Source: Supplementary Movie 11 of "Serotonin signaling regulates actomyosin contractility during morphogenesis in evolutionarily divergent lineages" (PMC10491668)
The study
The authors ask whether serotonin and its G protein-coupled receptors play a part in tissue shape change in early embryos. They use Drosophila embryos during germ-band (axis) extension, when the ectoderm narrows along the dorsal-ventral axis and lengthens along the anterior-posterior axis, and gastrulating chick embryos.

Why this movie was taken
It compares Rho1 activity, upstream of Myosin II, in embryos with and without the serotonin receptor 5HT2A. Top panel: control; bottom panel: 5HT2A-/- (null mutant mothers and fathers). Both show live ectoderm during germ-band extension. The single grey channel is ANI-RBD::mEGFP, a sensor made from the Rho1-binding part of anillin; brighter signal reports more active Rho1 (Rho1-GTP). Each frame is a maximum projection of 10 apical planes 0.5 µm apart, 100X objective, one frame per min. The printed clock (hr:min) runs from -00:05 to 00:21; what time zero marks is not stated for this movie. The paper calls dorsal-ventral oriented junctions vertical; no axes are labelled in the frames. Scale bar 5 µm.

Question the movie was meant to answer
How do the level and distribution of the Rho1-GTP sensor signal, at cell junctions and over the apical cell surface, compare between control and 5HT2A mutant embryos over time?

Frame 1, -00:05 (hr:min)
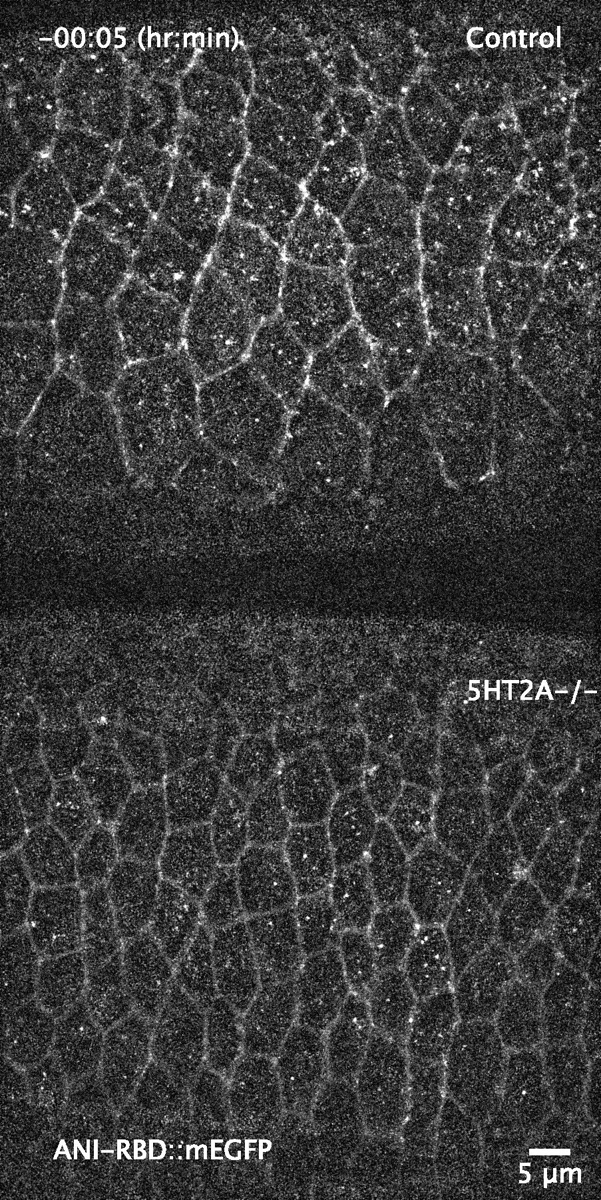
The control ectoderm already has Rho1 activity polarised along its cell borders, the state expected to drive axis extension. This epithelium is a single sheet of cells joined by adherens junctions, with a contractile actomyosin cortex under each apical surface. In the fly germ band, earlier work shows that GPCR signalling through G proteins and RhoGEFs loads Rho1 with GTP. Rho1-GTP activates Rok and so Myosin II, which shortens the dorsal-ventral oriented ("vertical") junctions, while medial-apical pulses help pull on them. Cells then exchange neighbours and the tissue lengthens. The experiment asks whether the serotonin receptor 5HT2A feeds into this pathway at the level of Rho1.

In the control, the anillin-based sensor is strongest on junctions I take to be vertical, linked across several cells into cable-like lines, while many transverse junctions are faint. Bright puncta also dot the apical surfaces, perhaps small cortical Rho1-GTP clusters or sensor on vesicles. In the 5HT2A mutant, vertical junctions carry roughly a fifth to a quarter less sensor and puncta are fewer, so Rho1 activity is probably lower from the outset. The mutant's vertical junctions are nonetheless brighter than its transverse ones, so polarity is present at a lower level. The mutant cells also look smaller apically, so differences in stage, region or focal depth could contribute. One frame cannot show whether any junction is shrinking.

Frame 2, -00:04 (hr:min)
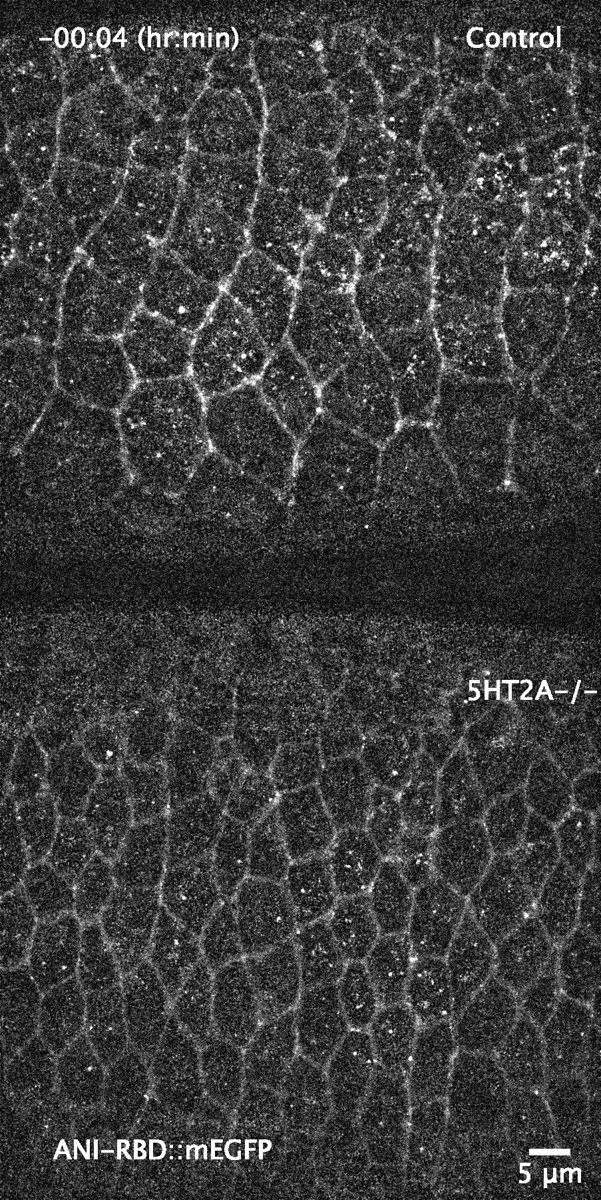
The control ectoderm keeps its planar-polarised Rho1 activity over this minute, while active Rho1 over the apical surface appears to rise in a few cells. The sensor still marks the same vertical cables, although the whole field has slid along their length by about 4 µm. Junctions that can be matched between frames are about as long as before, so this is mainly tissue movement, and no neighbour exchange is evident.

Apical puncta have become denser in a group of control cells at one edge of the field, while other cells remain sparse. This patchiness would fit medial Rho1 pulses, which in earlier germ-band work rise and fall over a minute or two and recruit Myosin II. One interval cannot tell a pulse from a change in focus or from vesicles.

The 5HT2A mutant remains dimmer, with its vertical lines still the stronger ones and scattered puncta in some central cells. Its sheet has also moved about 4 µm along those lines. Apical Rho1 activity therefore looks reduced but not absent.

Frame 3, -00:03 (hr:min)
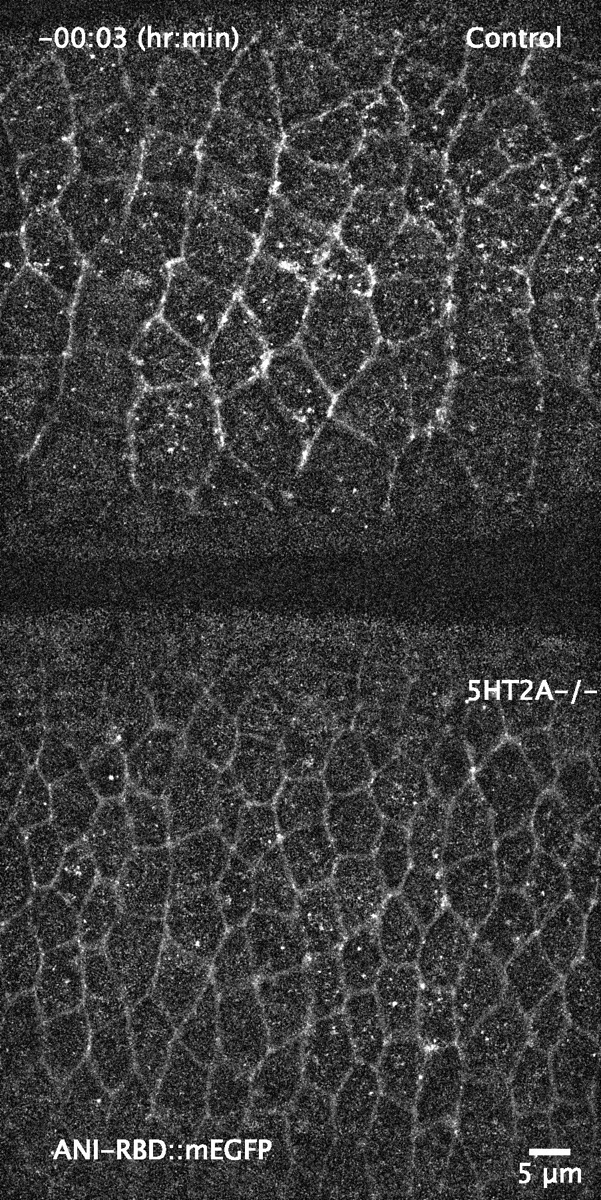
Rho1 activity in the control now concentrates in short stretches of cortex rather than rising everywhere. In one central cell, the sensor thickens and brightens along a short, roughly vertical border that looks about a quarter shorter than a minute ago. The border on the opposite side also looks shorter, and the cell's apical surface has contracted by about a quarter, from roughly 73 to 55 µm². This fits Rho1 driving Myosin II contraction of this cell, though Myosin is not imaged. No neighbour exchange has finished.

A neighbouring, smaller cell gains a dense Rho1-GTP patch along an oblique border and the adjoining apical cortex, and its surface shrinks by about a fifth as puncta gather there, so activation is not confined to vertical junctions. Meanwhile, the cells at the edge have lost much of their dense puncta. That rise and fall favours a transient medial pulse, although focus could still contribute.

The 5HT2A mutant shows only isolated bright junctional spots and scattered puncta. Its junctions remain dim, if still stronger along the vertical, with no comparable local burst.

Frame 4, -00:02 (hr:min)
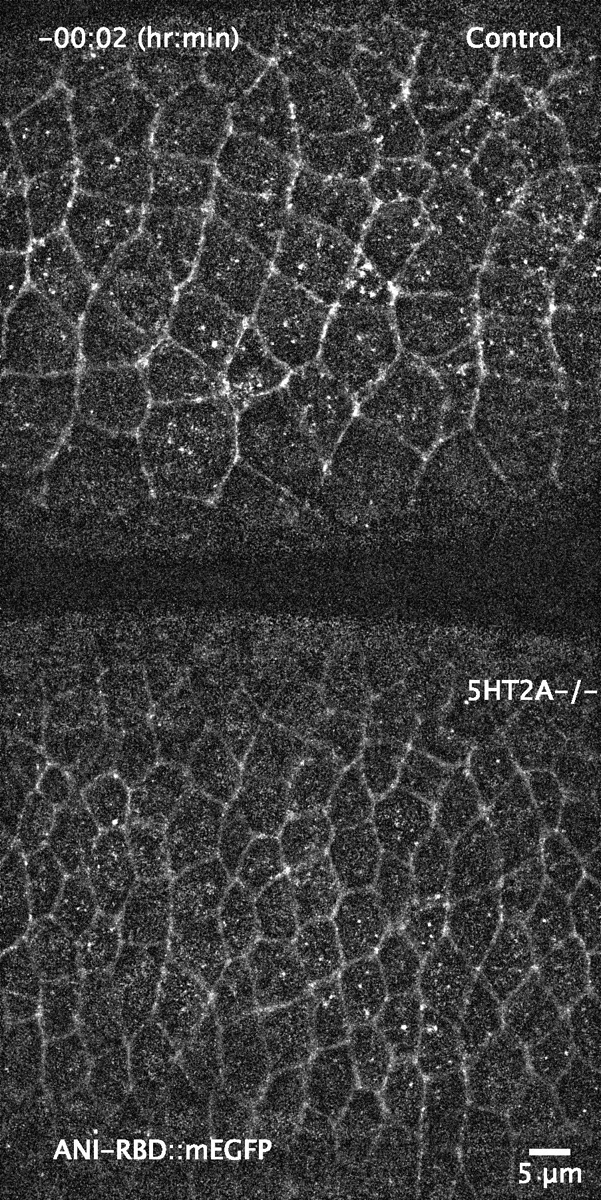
Medial Rho1 activation now appears in the same central control cell whose borders were shortening. Sensor puncta have gathered at one end of its apical surface, beside the short vertical borders that flank it. Both borders look shorter again, one by roughly a third, and the apical surface has contracted to about 41 µm², little more than half its area two minutes ago. This fits a medial actomyosin pulse cooperating with junctional Myosin II to pull these contacts in. Myosin is not imaged, however, and the cell has not yet exchanged neighbours.

The neighbouring burst is contracting rather than spreading. Its dense patch on the oblique border has broken into a fainter beaded line, while puncta fill the adjoining small apical surface, which has shrunk to a triangle about a third smaller than at -00:04. A vertical junction next to it has brightened with little change in length, so more active Rho1 does not bring immediate shortening.

The 5HT2A mutant still shows thin junctions and scattered puncta, without comparable clusters. That supports weaker local Rho1 activation, though its cells' smaller apical areas still complicate the comparison.

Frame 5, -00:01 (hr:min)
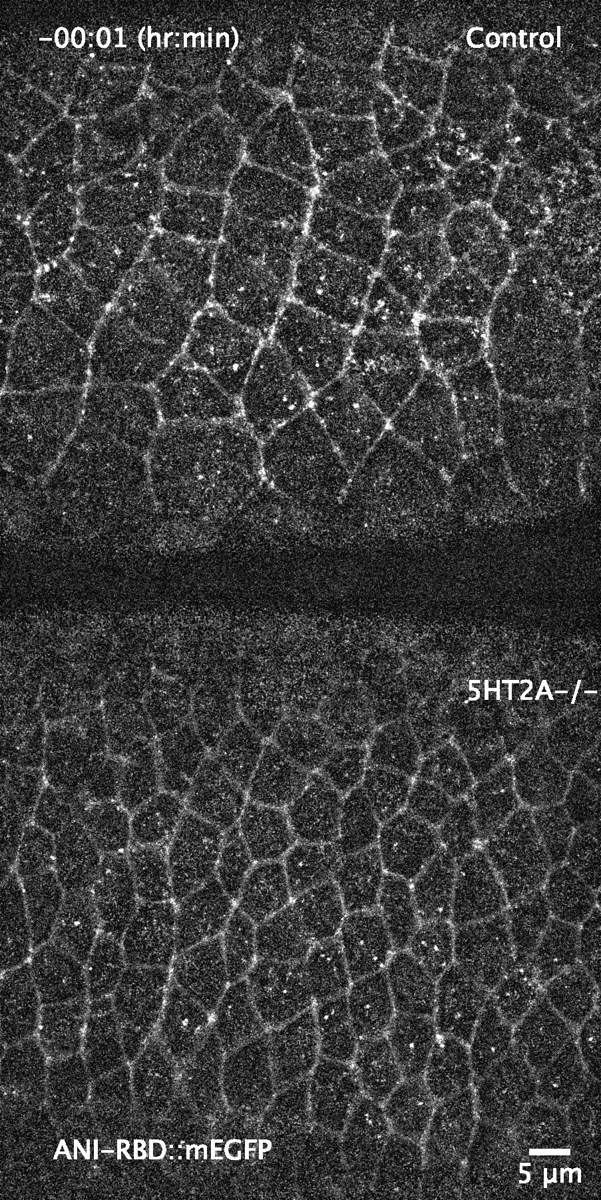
Medial Rho1 pulses in the control are ending in the two contracted cells while activity starts elsewhere and builds along a vertical cable. The cluster on the small apical surface beside the beaded oblique border has dispersed to a few spots, and that surface has widened by about a fifth. The central cell also has fewer puncta and has re-expanded to about 54 µm², as expected when a contractile pulse ends. Its flanking border nevertheless stays short, at 2 µm or less, so the pulse relaxed without the junction regaining its length, as a ratchet would require. The cell next to the small one along the dorsal-ventral axis has gained a fine cluster over its apical surface, and both its flanking vertical borders look about a fifth shorter. No cell has clearly exchanged neighbours.

One previously faint stretch of the central vertical cable is now bright and nearly continuous with the rest, but barely shorter. Across the field, transverse borders have gained relative to vertical ones, so overall polarity is weaker than at the start.

The 5HT2A mutant's junctions look more continuous yet still thin, perhaps partly from focus. Its puncta stay isolated, with no medial clusters.

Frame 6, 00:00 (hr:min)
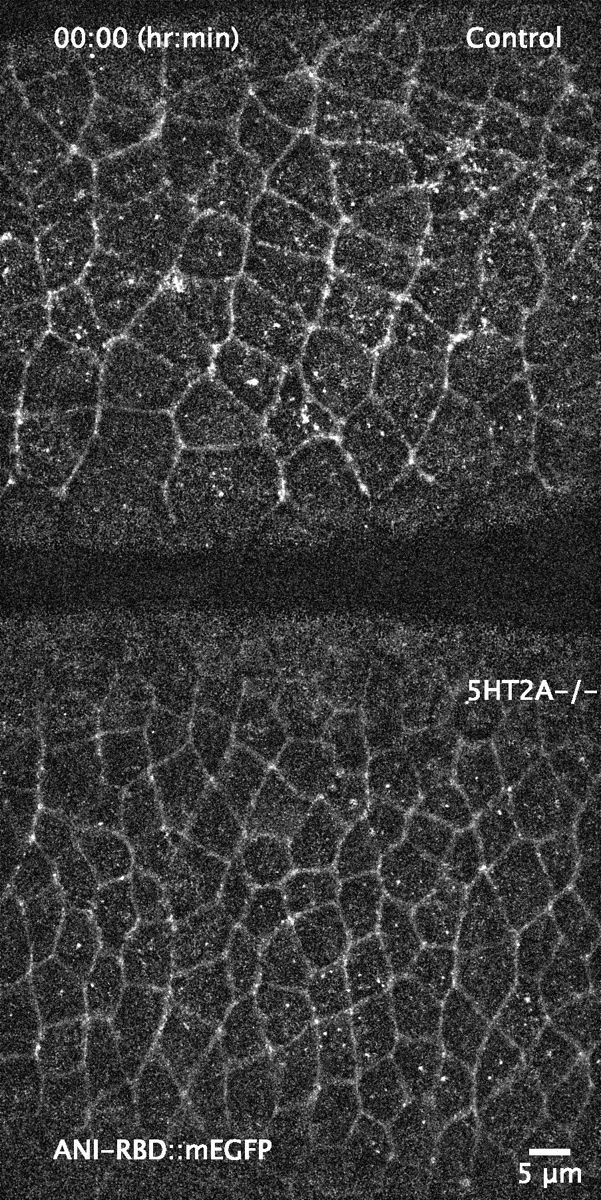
Medial Rho1 activity in the control ectoderm is still short-lived, switching on in one cell as it fades in another. The fine sensor cluster beside the small cell has largely dispersed, while the central cell that contracted at -00:02 has gathered several large, bright puncta over its apical surface again. A second burst in the same cell two minutes after the first fits a repeating pulse, though some of the bright spots could be vesicles.

Junctional activity is also being redistributed. One vertical border in a neighbouring column is brighter and about a third shorter, consistent with Rho1-driven Myosin II contraction. The cell whose medial cluster faded keeps flanking borders of about the same length, so shortening is not steady. Elsewhere, a bright transverse border has faded, leaving a dense Rho1-GTP patch at its end. No neighbour exchange is evident. The sheet now slides about 3 µm per minute across the cables as well as along them, as a germ band flowing along the body axis would.

The 5HT2A mutant keeps thin junctions and scattered small puncta, without comparable clusters.

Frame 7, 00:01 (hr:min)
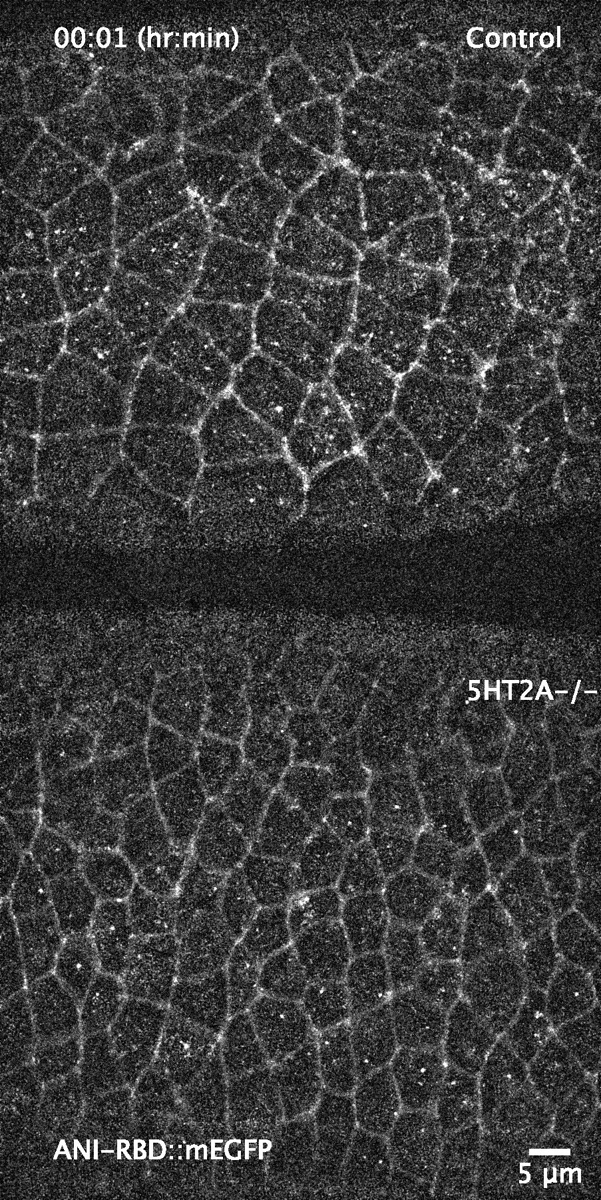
The control ectoderm is ending some local bursts of Rho1 activity and starting others. In the cell that held large medial puncta, the sensor has broken into smaller, dispersed spots while its oblique flanking border brightens. Active Rho1 may be shifting from the medial cortex to the junction, although that border keeps about the same length. The dense patch at the end of the faded transverse border has shrunk to a small spot at a vertex, so such patches also last only a minute or two. Meanwhile, a new dense Rho1-GTP patch forms at one end of a contact about 6 µm long, one column away from the central cable.

One border in the central vertical cable is about a third shorter, while the stretch just beyond it is unchanged. Contraction thus probably acts junction by junction. Several transverse and oblique borders are also clearer, so polarity stays weaker than at the start, perhaps partly through focus. No neighbour exchange is evident.

The 5HT2A mutant now forms one small Rho1-GTP cluster on a central transverse border. Local activation therefore remains possible without the receptor, but appears rarer and weaker.

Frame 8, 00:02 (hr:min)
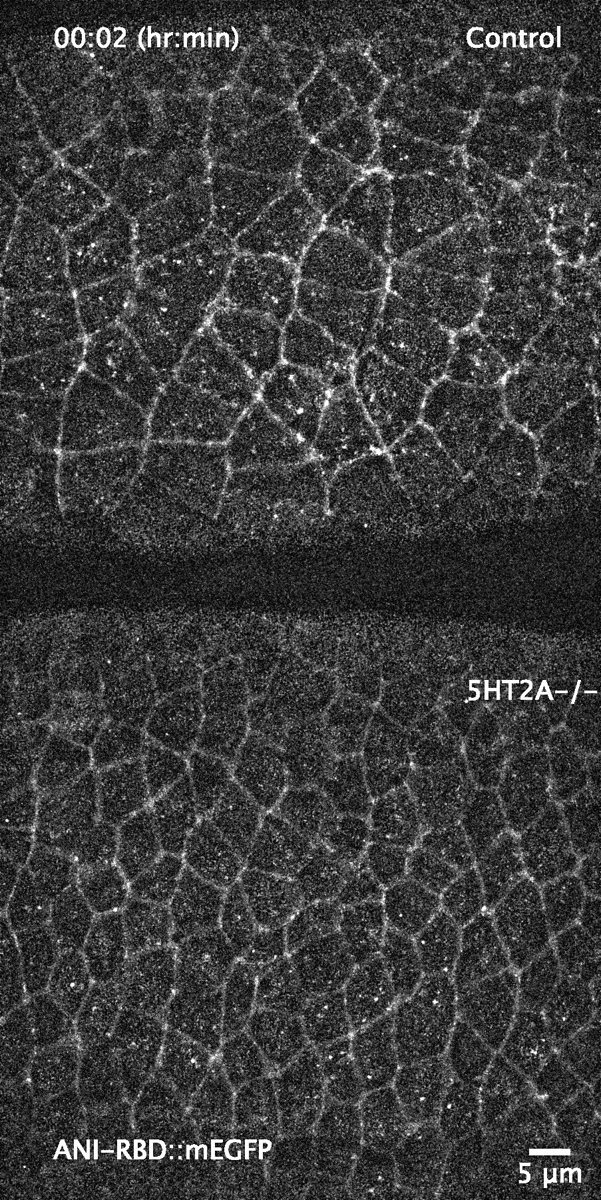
The control ectoderm's Rho1 activity shifts between borders of its central cells without restoring its early polarity. The transverse border of one central cell has faded to stubs near its ends, while the short vertical border it meets has brightened at about the same length. Many other transverse borders stay clear, so across the field vertical and transverse borders differ no more than a minute ago. The next cable stretch has dimmed, which again suggests junction-by-junction control; focus may exaggerate the fading.

One column away, the contact that carried a dense Rho1-GTP patch has shortened from about 6 to 4.5 µm as the patch disperses, and the short vertical contact just below it has roughly halved, to about 1 µm. Active Rho1 here came before shrinkage.

In the wedge-shaped cell with dispersed puncta, medial signal is sparser, while active Rho1 concentrates along its flanking border and the cortex near its apex. A large spot in the adjoining cell persists, so some puncta may be vesicles rather than pulses.

The 5HT2A mutant no longer shows an obvious cluster, so that activation was probably transient too. Its junctions remain thin and weak.

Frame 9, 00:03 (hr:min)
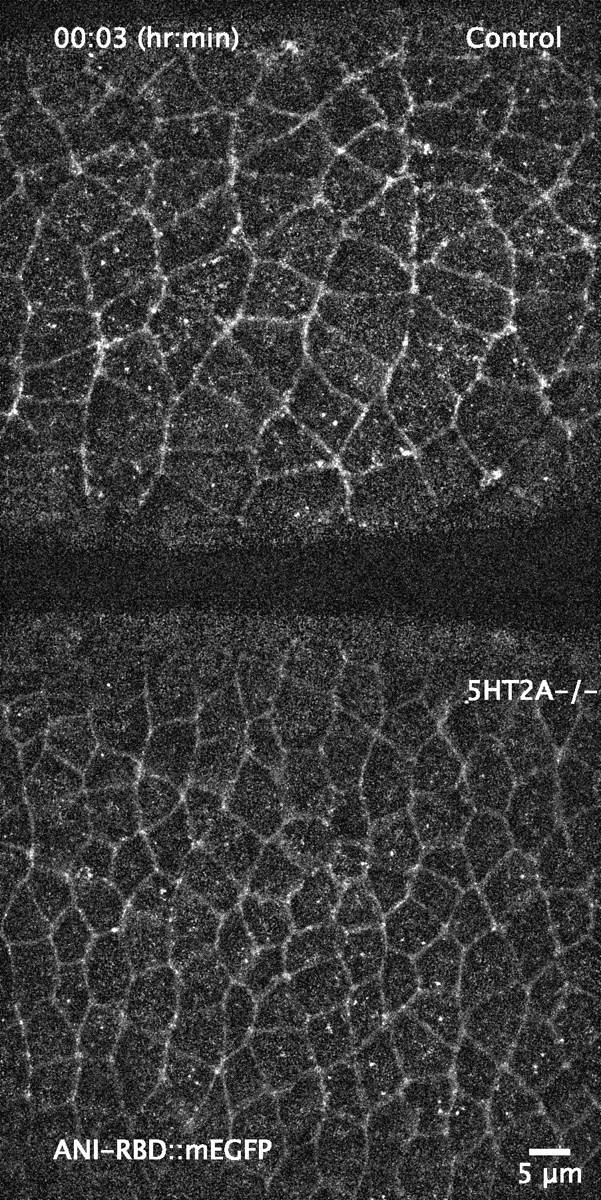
The central control cells are now in a quieter phase of medial Rho1 activity, with active Rho1 held mainly in short stretches of junction. The cell beside the central cable has lost most of its apical puncta, and the wedge-shaped cell keeps few. A couple of discrete spots persist next door, more like vesicles than pulses.

Junctional Rho1 is still patchy. The cable has a gap just below the central cell's short vertical border, while the stretch beyond has brightened; the short border itself stays bright at about 3.5 µm. The neighbouring column's vertical border is sharper. A nearby oblique border has almost vanished while another has appeared, too fast for a real rearrangement, so focus or sensor level is likelier. The transverse border I described as faded is faintly continuous again, so that loss was flicker rather than stable polarisation. The sheet slid about 3 µm across the cables without a completed neighbour exchange.

The 5HT2A mutant keeps weak junctions, still stronger along the vertical, with one small punctate cluster.

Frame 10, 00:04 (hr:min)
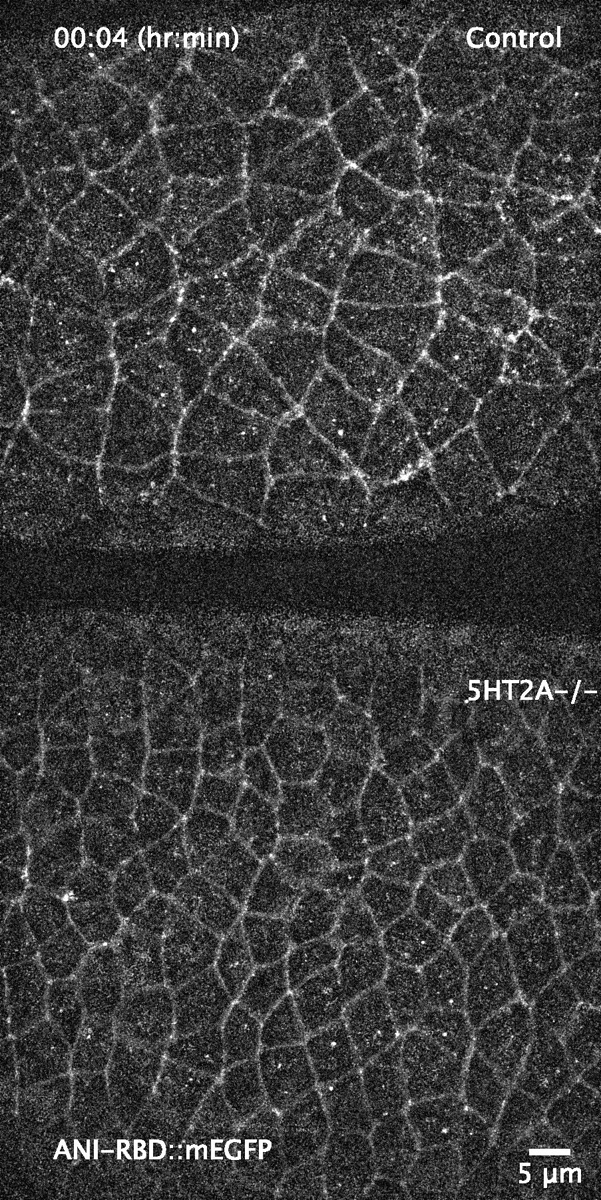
The control ectoderm is shifting active Rho1 between stretches of existing junctions. The gap in the central cable has filled with a beaded line of sensor, so the contact had not been lost there; local activity or focus had dipped. The vertical stretch on the other side of the central cell's short border has dimmed, while the short border itself keeps about the same length. Transverse and oblique borders around these cells are also clearer, so polarity has loosened again.

A few cells away, a broad, dense Rho1-GTP patch now covers an oblique border that held only a small spot and a faint line. Medial activation also appears to return in a small neighbouring cell, where puncta crowd near a bright junction. Both could be new contractile pulses, but no neighbour exchange is evident.

The 5HT2A mutant's junctions stay thin. Its punctate cluster near the edge of the field looks brighter and more compact, but is still isolated; it could be a rare local burst or a sensor-bearing vesicle.

